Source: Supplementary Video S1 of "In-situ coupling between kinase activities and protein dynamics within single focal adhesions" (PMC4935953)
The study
The authors target FRET biosensors for the kinases Src and FAK to focal adhesions (FAs) in living human MDA-MB-231 breast cancer cells, and follow kinase activity and FA dynamics during adhesion to fibronectin-coated glass.

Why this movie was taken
It is part of the basic characterisation of the FAT-Src biosensor. One transfected cell, without kinase inhibitor, is filmed after being held in suspension for 1 h and placed on the glass. The biosensor (ECFP, SH2 domain, Src substrate, YPet) carries the FA-targeting domain of FAK; the paper also reports diffuse signal at perinuclear structures. Single panel, wide-field, 100x objective (printed as "1003"). Colour shows the ECFP/FRET emission ratio, used as a readout of Src activity: green is lower, red is higher. The printed clock runs from 0.0 to 115.5 min over 80 frames; the frame interval is not stated. No scale bar or colour bar is visible in the frames supplied.

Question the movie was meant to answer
Does the Src biosensor ratio change while a cell adheres to the glass, when and where, and how do cell shape and biosensor distribution change over the same time?

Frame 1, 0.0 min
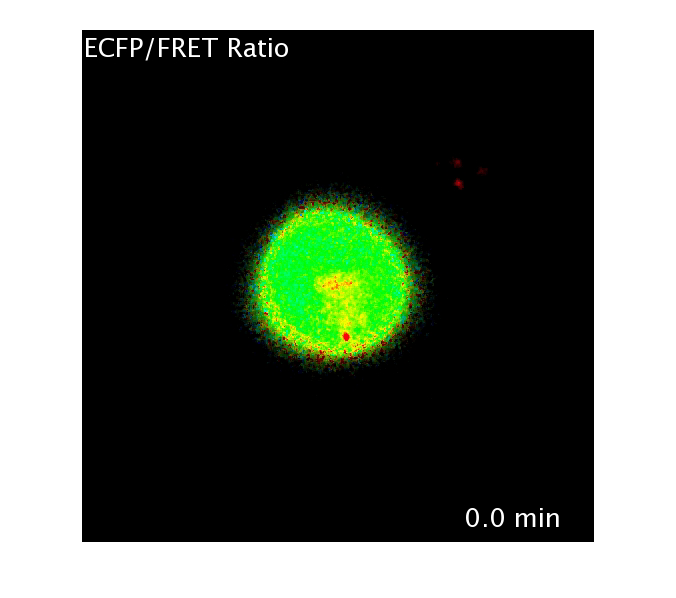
This breast cancer cell has just met fibronectin after an hour in suspension, and it has not yet begun to spread. Normally, integrins bind fibronectin and cluster, recruiting talin, paxillin and FAK. FAK autophosphorylates at Tyr397 and docks Src through its SH2 domain, and the pair phosphorylates adhesion proteins, driving Rac-dependent protrusion and adhesion turnover. The biosensor reports on Src: once Src phosphorylates its substrate segment, the sensor's own SH2 domain binds it, pulling ECFP and YPet apart, so FRET falls and the ECFP/FRET ratio rises. FAK's targeting domain should carry the sensor into adhesions as they form, so the movie tests whether Src activity rises during adhesion, and where.

For now the cell is a rounded ball with no lamella and no resolvable adhesions, and the sensor is spread through the cell body. The ratio is low across most of it, consistent with weak Src activity while integrins are largely unengaged. A patch running from the cell centre toward one edge is moderately higher, probably the perinuclear pool, though wide-field light through a thick cell mixes depths. The speckled rim is dim, so its extreme ratios are mostly noise rather than cortical Src activity.

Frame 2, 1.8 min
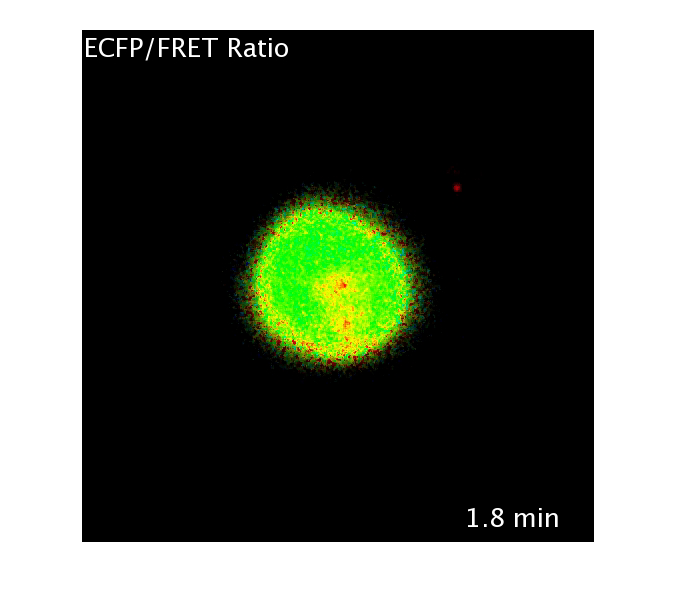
The cell is still in the lag before spreading: it remains a ball of about the same width, with no lamella and no resolvable adhesions. In other cells, the first integrin-fibronectin bonds form within this lag, before actin polymerisation pushes the edge outward, so early signalling could precede any change in shape.

The biosensor ratio may have begun to edge up. The lowest values have become scarcer through the cell body, and the moderately raised central zone is broader and less sharply bounded, still reaching toward the same edge. If real, this would fit a little more sensor being phosphorylated by Src, probably in the perinuclear and cytosolic pools, since no adhesions are visible to hold it. The shift is small and comes from only two time points, so settling of the thick cell through the focal plane could also produce it. A sustained rise in later frames would favour Src activation.

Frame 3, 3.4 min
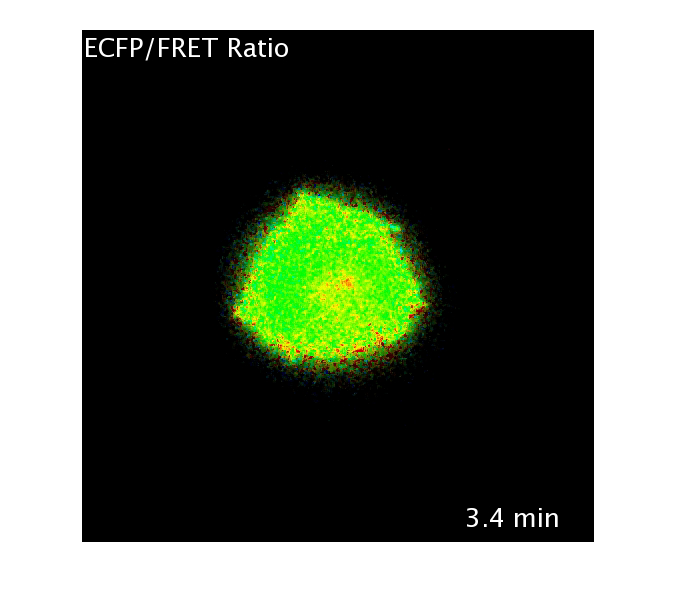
The cell has left the lag and begun to grip the fibronectin. Its round outline has become angular within about 1.6 min, with three corners pushed out and flatter edges between them, and its projected area has grown by about a fifth. Corners like these probably mark where integrins have caught the matrix and local actin polymerisation has pushed the membrane out, with cortical tension pulling the stretches between them taut. The margin is also crisper inside a hazy surround, as expected if a basal contact is now in focus beneath a still-rounded body, although refocusing alone could sharpen it.

The Src sensor keeps the small cell-wide rise of 1.8 min but does not add clearly to it: the lowest values stay scarce across the body, well away from the centre, while the raised central zone fades and no longer reaches the edge as a distinct band. The cell-wide shift could be weak early Src activation, though flattening of a thick cell is a rival; the central band was more likely a matter of focal depth. High values at the margin are no commoner than before, and no discrete adhesions are resolved there, so early adhesion signalling remains possible but unproven.

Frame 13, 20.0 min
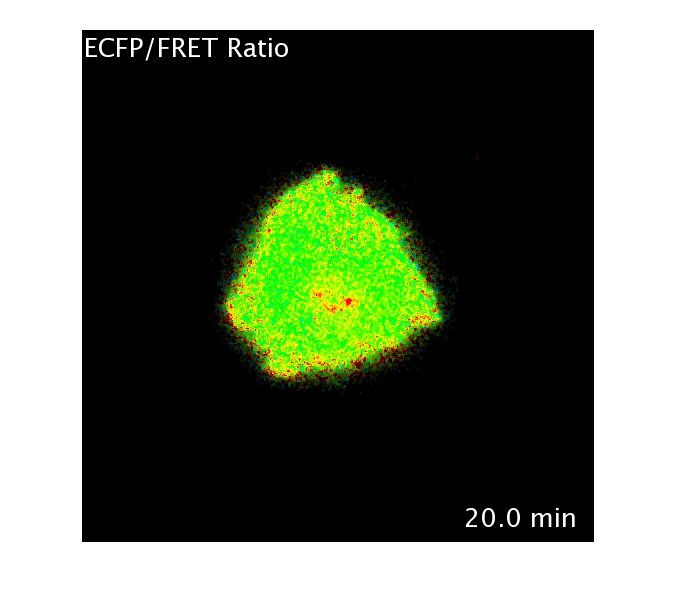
The cell is spreading slowly from a few stable anchor points instead of flattening evenly. A new corner is out by 6.7 min, and it and the two flanking corners then hold their places and creep outward, with nearly straight edges between them, while a smaller corner on the opposite side flattens away. By 20 min the cell is only about 10 to 20% larger across than at 3.4 min, and most of the early reshaping was quick. Persistent corners suggest integrin clusters that bear load, with actomyosin probably tensing the edges between them; no separate adhesions are resolved.

The Src sensor still reads low across most of the cell, but a small central cluster of high ratio recurs from 8.2 min, with varying strength, probably perinuclear. It could be active Src on endosomal membranes, or sensor in acidic compartments that dim YPet. High values at the corners and margin become commoner until about 15 min and then partly recede, while the margin as a whole stays slightly above the interior. That could be early, fluctuating adhesion-linked Src activity, though noise at a dim edge remains a rival.

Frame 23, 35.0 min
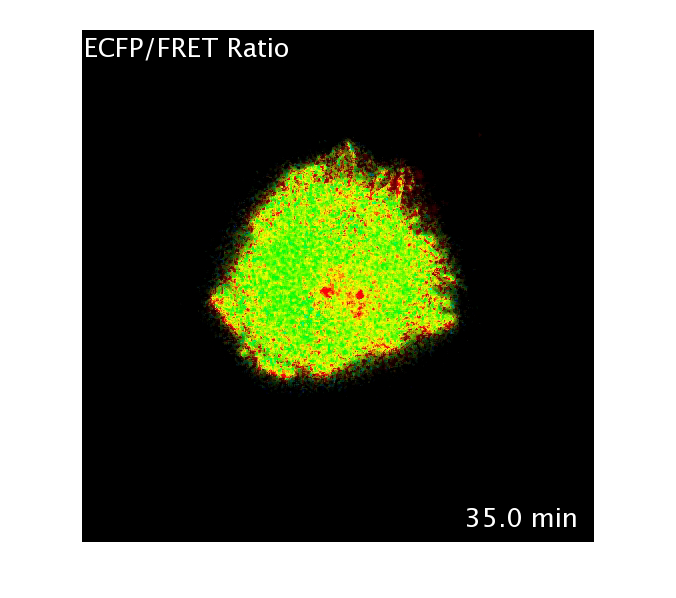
The cell has switched from anchoring at corners to advancing along one side, where its first resolvable adhesions are probably assembling. The formerly straight edge between two corners puts out a short radial streak by 24.7 min, and more follow until it is ragged and bowed outward at 35 min, with a thin, dim lamella between the streaks. The opposite edge barely moves, so spreading is polarised. Actin polymerisation probably drives the protrusion, while tension on its integrin clusters elongates them and recruits the sensor through FAK's targeting domain. Filopodia or membrane folds could look similar.

Src activity at this front is uncertain: the streaks mix low, intermediate and high ratios, and the highest values lie largely in the dim lamella, where noise is worst. The cell body also leaves its plateau: its ratio steps up between 24.7 and 29.4 min, just as the first streaks appear, and then holds to 35 min. This timing fits Src activation coupled to adhesion assembly, although thinning of the spreading cell or bleaching could contribute. The central signal now persists as two foci that enlarge, favouring stable perinuclear structures over flicker.

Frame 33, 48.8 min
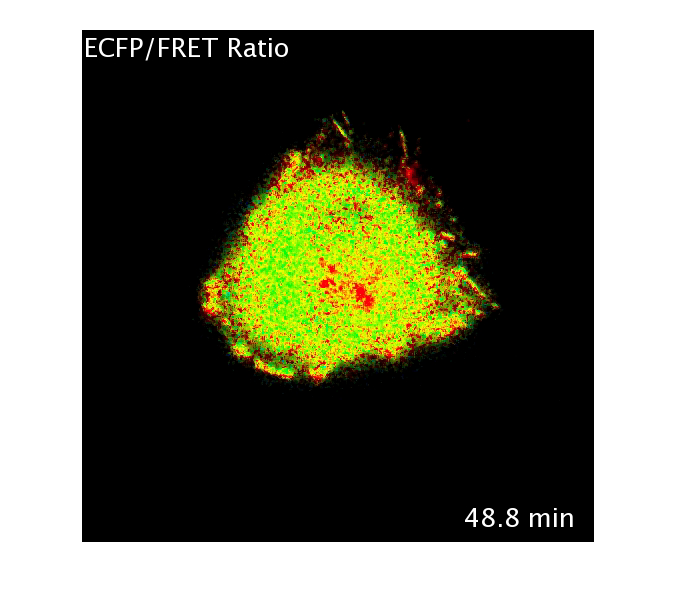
The cell now builds separate, elongated adhesions along its advancing front, the clearest adhesion assembly so far. The streak that formed second, at the former corner, reaches outward until about 38-39 min; its outer end then holds nearly still while its inner part fades, leaving a thin line ahead of the cell body. The first streak shoots outward at 42 min and its tip then only creeps, its base still joined to the lamella. Others separate along the same side by 45 min, including a long one at the leading corner. Holding position fits integrin clusters anchored to fibronectin better than mobile filopodia or folds. Actin polymerisation probably carries the dim lamella past them while actomyosin pulls them into lines. The trailing edge hardly moves but gains short segments parallel to its margin, perhaps adhesions under a tensed edge.

Averaged over whole adhesions, the Src ratio is higher along the front and trailing edge than in the cell body, and less so at the leading corner. Equally bright, thin cytoplasm reads nearly as high, so only a modest excess can be credited to the adhesions. Low ratios grow scarcer across the body, extending the modest rise, though bleaching remains possible. One perinuclear focus enlarges by 38 min and persists; the other breaks into smaller spots. A faint dim round area appears in the body near the front by 45 min.

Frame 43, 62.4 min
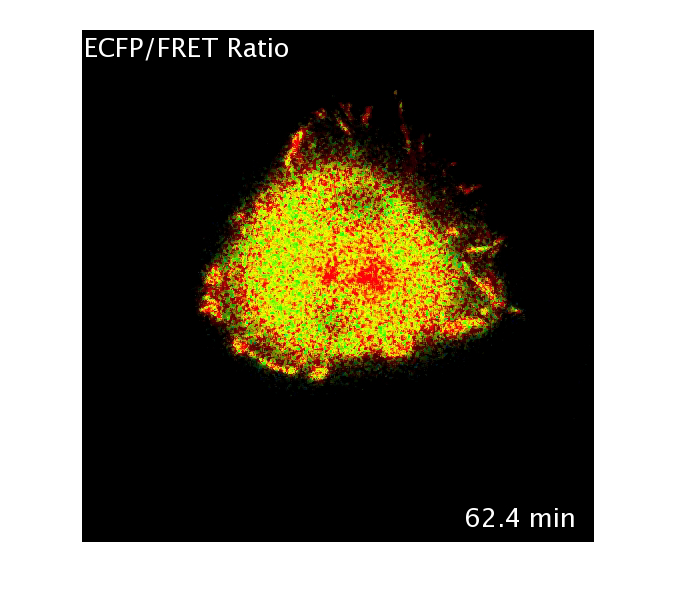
The cell is now flattening around a ring of established adhesions while its front keeps adding new ones. Most of the remaining advance is at the leading corner, where elongated adhesions frame a thinned, dim lamella that pushes outward. At the front-flank corner, a broad patch narrows into a long separate adhesion by about 58 min. Short new ones appear farther out along the front, and the oldest streak extends outward. The opposite edge stays put as its segments stand clear of the body, supporting adhesions there. Actomyosin tension probably elongates these sites as the cytoplasm thins between them. The dim round area near the front deepens by 54 min, perhaps a vacuole or thinning.

The ratio climbs gradually in body and adhesions, then jumps in the body between 61.1 and 62.4 min. Until that step the adhesions read somewhat higher than equally bright cytoplasm; during it they barely change, so it narrows the gap. A cytoplasmic rise in Src activity is possible. The perinuclear foci broaden at the same step, so a focus shift may contribute, although the adhesions stay resolved; steady bleaching alone would not produce such a jump.

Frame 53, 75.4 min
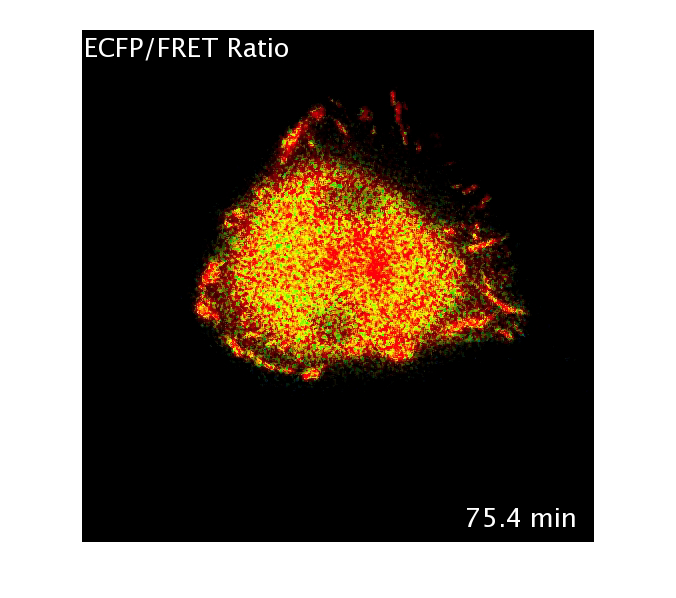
The cell has largely stopped widening and is now consolidating its grip. Its outline barely changes while the adhesions hold position and mature: the front-flank adhesion thickens, the long front streak becomes a continuous line at its outer end, and a streak at the leading corner joins a small outlying spot. The trailing segments stand clearer of the body as an arc. Stable integrin anchors under actomyosin tension would explain this, with FAK-targeted sensor probably accumulating as they mature.

Only about a third of the abrupt body rise at 62.4 min reversed by 65.0 min, and it was regained by 66.3 min, so most of the step was lasting and a passing focus shift explains little of it. The ratio then climbs steadily in body and adhesions, and the foci begin to merge into a broader raised zone. Front adhesions are now mostly high and still somewhat above the body, consistent with rising Src activity, though gradual YPet bleaching would also fit the steady climb. A second dim round area becomes clearer near the trailing side; both are possibly vacuoles excluding the sensor.

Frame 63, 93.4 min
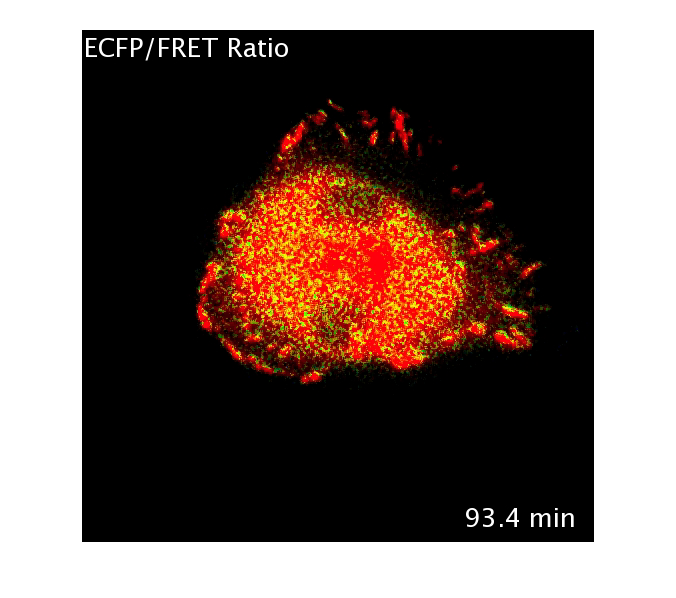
The cell is now remodelling its adhesions within a nearly fixed footprint. At the leading corner, the long streaks fade along their inner parts while their outer ends thicken into short, separate plaques, and a new adhesion appears farther along that margin by about 87 min. The long front streak instead loses its outer tip, mostly at about 88 min, and broadens, with short adhesions strengthening beside it. Probably integrin-talin links are being lost at some ends while actomyosin tension reinforces others. Cytoplasm also thins behind the trailing arc, isolating it further.

The ratio keeps climbing gradually in the cell body, and the perinuclear zone strengthens and spreads. Adhesions now read mostly high, but the body has nearly caught up: their lead over it has shrunk steadily since 75.4 min. The convergence could mean that Src activity has risen through the cytoplasm as well, but it is partly a display effect, because many adhesions now sit at the top of the range, hiding any further rise. The adhesions also sharpen after 90.8 min, so focus may sway the comparison. Progressive YPet bleaching still fits the cell-wide drift.

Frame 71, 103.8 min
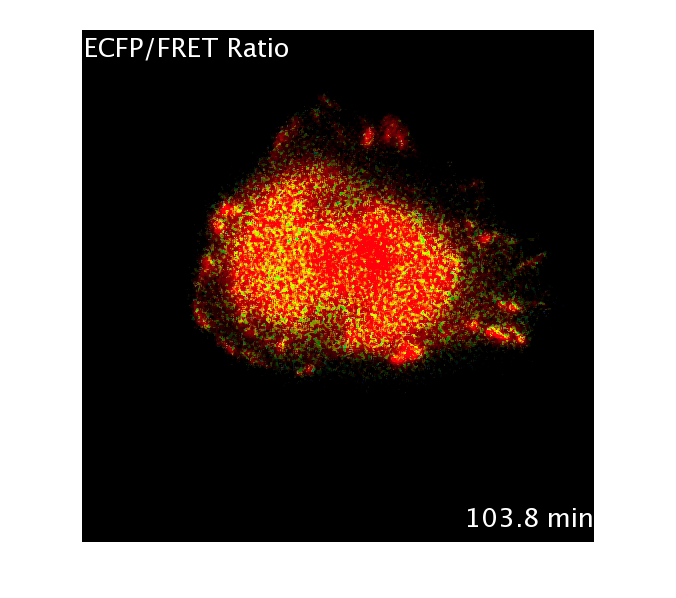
The cell is holding its footprint while some front adhesions lose sensor and others persist. Up to 102.5 min the elongated adhesion at the front-flank corner thins and dims, and the small ones midway along the front fade, while the front pair stays as short, thick plaques and the leading-corner streaks and trailing arc hold position. This suggests selective turnover, probably because FAK-targeted sensor leaves weakening sites while actomyosin tension keeps others engaged; a slight loss of focus could add to it. The dimming of nearly all adhesions at 103.8 min is different: they blur together within one interval, so it is probably defocus, not disassembly.

The body ratio steps up between 97.3 and 98.6 min, stays high to 102.5 min, then returns to about its earlier level at 103.8 min. The leading-corner and trailing adhesions rise with it at 98.6 min, so the step is cell-wide. Such a reversal argues against bleaching alone, but the fall coincides with defocus, so a Src pulse is unproven. Adhesions at the leading corner and trailing edge had slipped back to about the body's level or below by 97.3 min, while the front plaques stay high throughout, so adhesions differ from one another. The perinuclear foci have blended into one broad raised zone.

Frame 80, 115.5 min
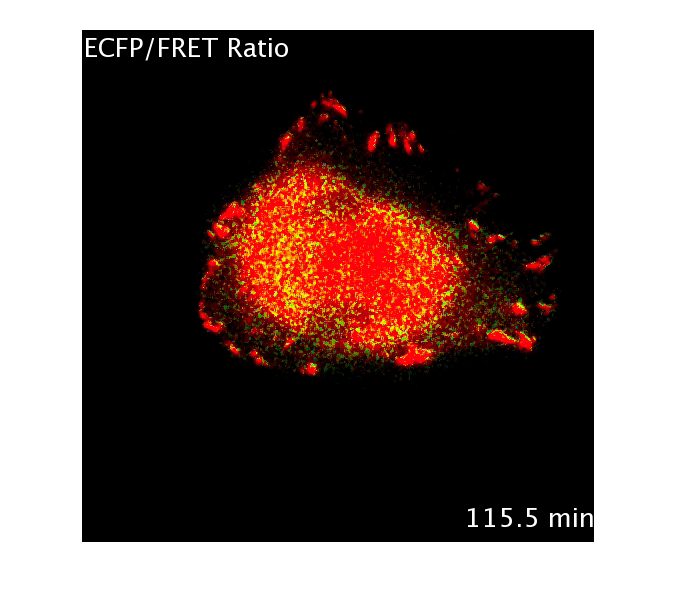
The cell ends the film holding its footprint on a ring of short, dense adhesions. Most reappear where they were by 105.1 min, a single interval later, which confirms that the dimming at 103.8 min was mainly defocus. The front-flank adhesion returns as a chain of shorter plaques, and an oblique plaque at that corner thickens, so its earlier fading was not complete disassembly. One of the front pair resolves into a row of short parallel plaques, by splitting, new assembly or better focus. The trailing arc, once nearly continuous, now breaks into separate plaques. Actomyosin tension probably keeps these integrin clusters engaged and enriched in FAK-targeted sensor.

The body ratio stays down until 107.7 min although the adhesions are sharp again, so the fall at 103.8 min outlasts the defocus and may have been a real, brief decline. It then climbs to 112.9 min, and the raised perinuclear zone widens. The adhesions read almost uniformly high from 109 min. Overall the ratio rises cell-wide during adhesion, consistent with Src activation, but this cell has no bleaching control or non-phosphorylatable sensor of its own, and the saturated display hides any late adhesion-specific excess.

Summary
Fibronectin-bound integrins recruit FAK and Src, whose signalling promotes protrusion and adhesion turnover, while actomyosin tension matures the adhesions. This cell starts as a ball with diffuse sensor and a mostly low ratio (0.0 min). It becomes angular by 3.4 min and spreads slowly from persistent corners until 20 min. One side then advances, with radial streaks from 24.7 min and separate, elongated adhesions by 45-48.8 min, while the opposite edge stays nearly fixed and gains segments along its margin. Widening largely stops by 75.4 min. Long streaks then give way to shorter, thicker plaques within a nearly stable footprint (93.4-115.5 min), as sensor probably gathers there through FAK's targeting domain. The ratio shows a small early step by 1.8 min, a modest rise from about 26 min as the first streaks form, and a strong one after 61 min, with jumps that do not simply follow focus. Perinuclear foci with a high ratio, recurring from 8.2 min, eventually blend into one broad zone. Src activation is the likely but unproven cause.

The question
Largely answered. The ratio does rise: it is mostly low at 0.0 and 20.0 min, mixed at 48.8 min, and high through most of the body and adhesions at 93.4 and 115.5 min. Perinuclear foci lead, and the main rise follows visible adhesion assembly. Over the same period, the cell changes from round to angular to spread and polarised, and the sensor from diffuse to partly concentrated in peripheral adhesions. The study's companion films support Src activation. A cell pretreated with the Src inhibitor PP1 (Video S2), filmed on the same clock, still forms adhesions but stays at lower displayed ratios, drifting only slowly after 20 min. With the sister FAK sensor (Video S3), the ratio falls after a FAK inhibitor and does not climb steeply again under continued imaging. Steady bleaching is therefore an unlikely sole cause, but these are single cells whose expression, exposure and colour scales may differ, and the PP1 cell also rises early, so part of the early change may not need Src. Adhesions read modestly higher than equally bright cytoplasm from about 38 to 75 min, but thickness and background could contribute, and late values saturate.

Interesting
First, the perinuclear ratio is high from 8.2 min, before adhesions are resolved. Src on endosomes could be active before delivery to adhesions, although in other cells perinuclear c-Src can be inactive and moves outward on activation (PMC4750819); acidic compartments could instead dim YPet. The foci are clear; their cause is uncertain. Test with endosome and lysosome markers, a non-phosphorylatable sensor and Src inhibition.

Second, front adhesions are mainly radial, whereas trailing ones lie along the margin as an arc (48.8 and 93.4 min). The two sides may carry different actin architecture and tension. I am fairly confident of the geometry, but not the mechanism. Test with actin and myosin imaging, traction microscopy and myosin inhibition.

Third, leading-corner streaks fade along their inner parts while their outer ends thicken (75.4-93.4 min), but the long front streak loses its outer tip. Turnover may be set locally within each adhesion. Confidence is moderate, since focus varies. Test with TIRF imaging of paxillin or talin alongside the sensor, with and without Src or FAK inhibition.

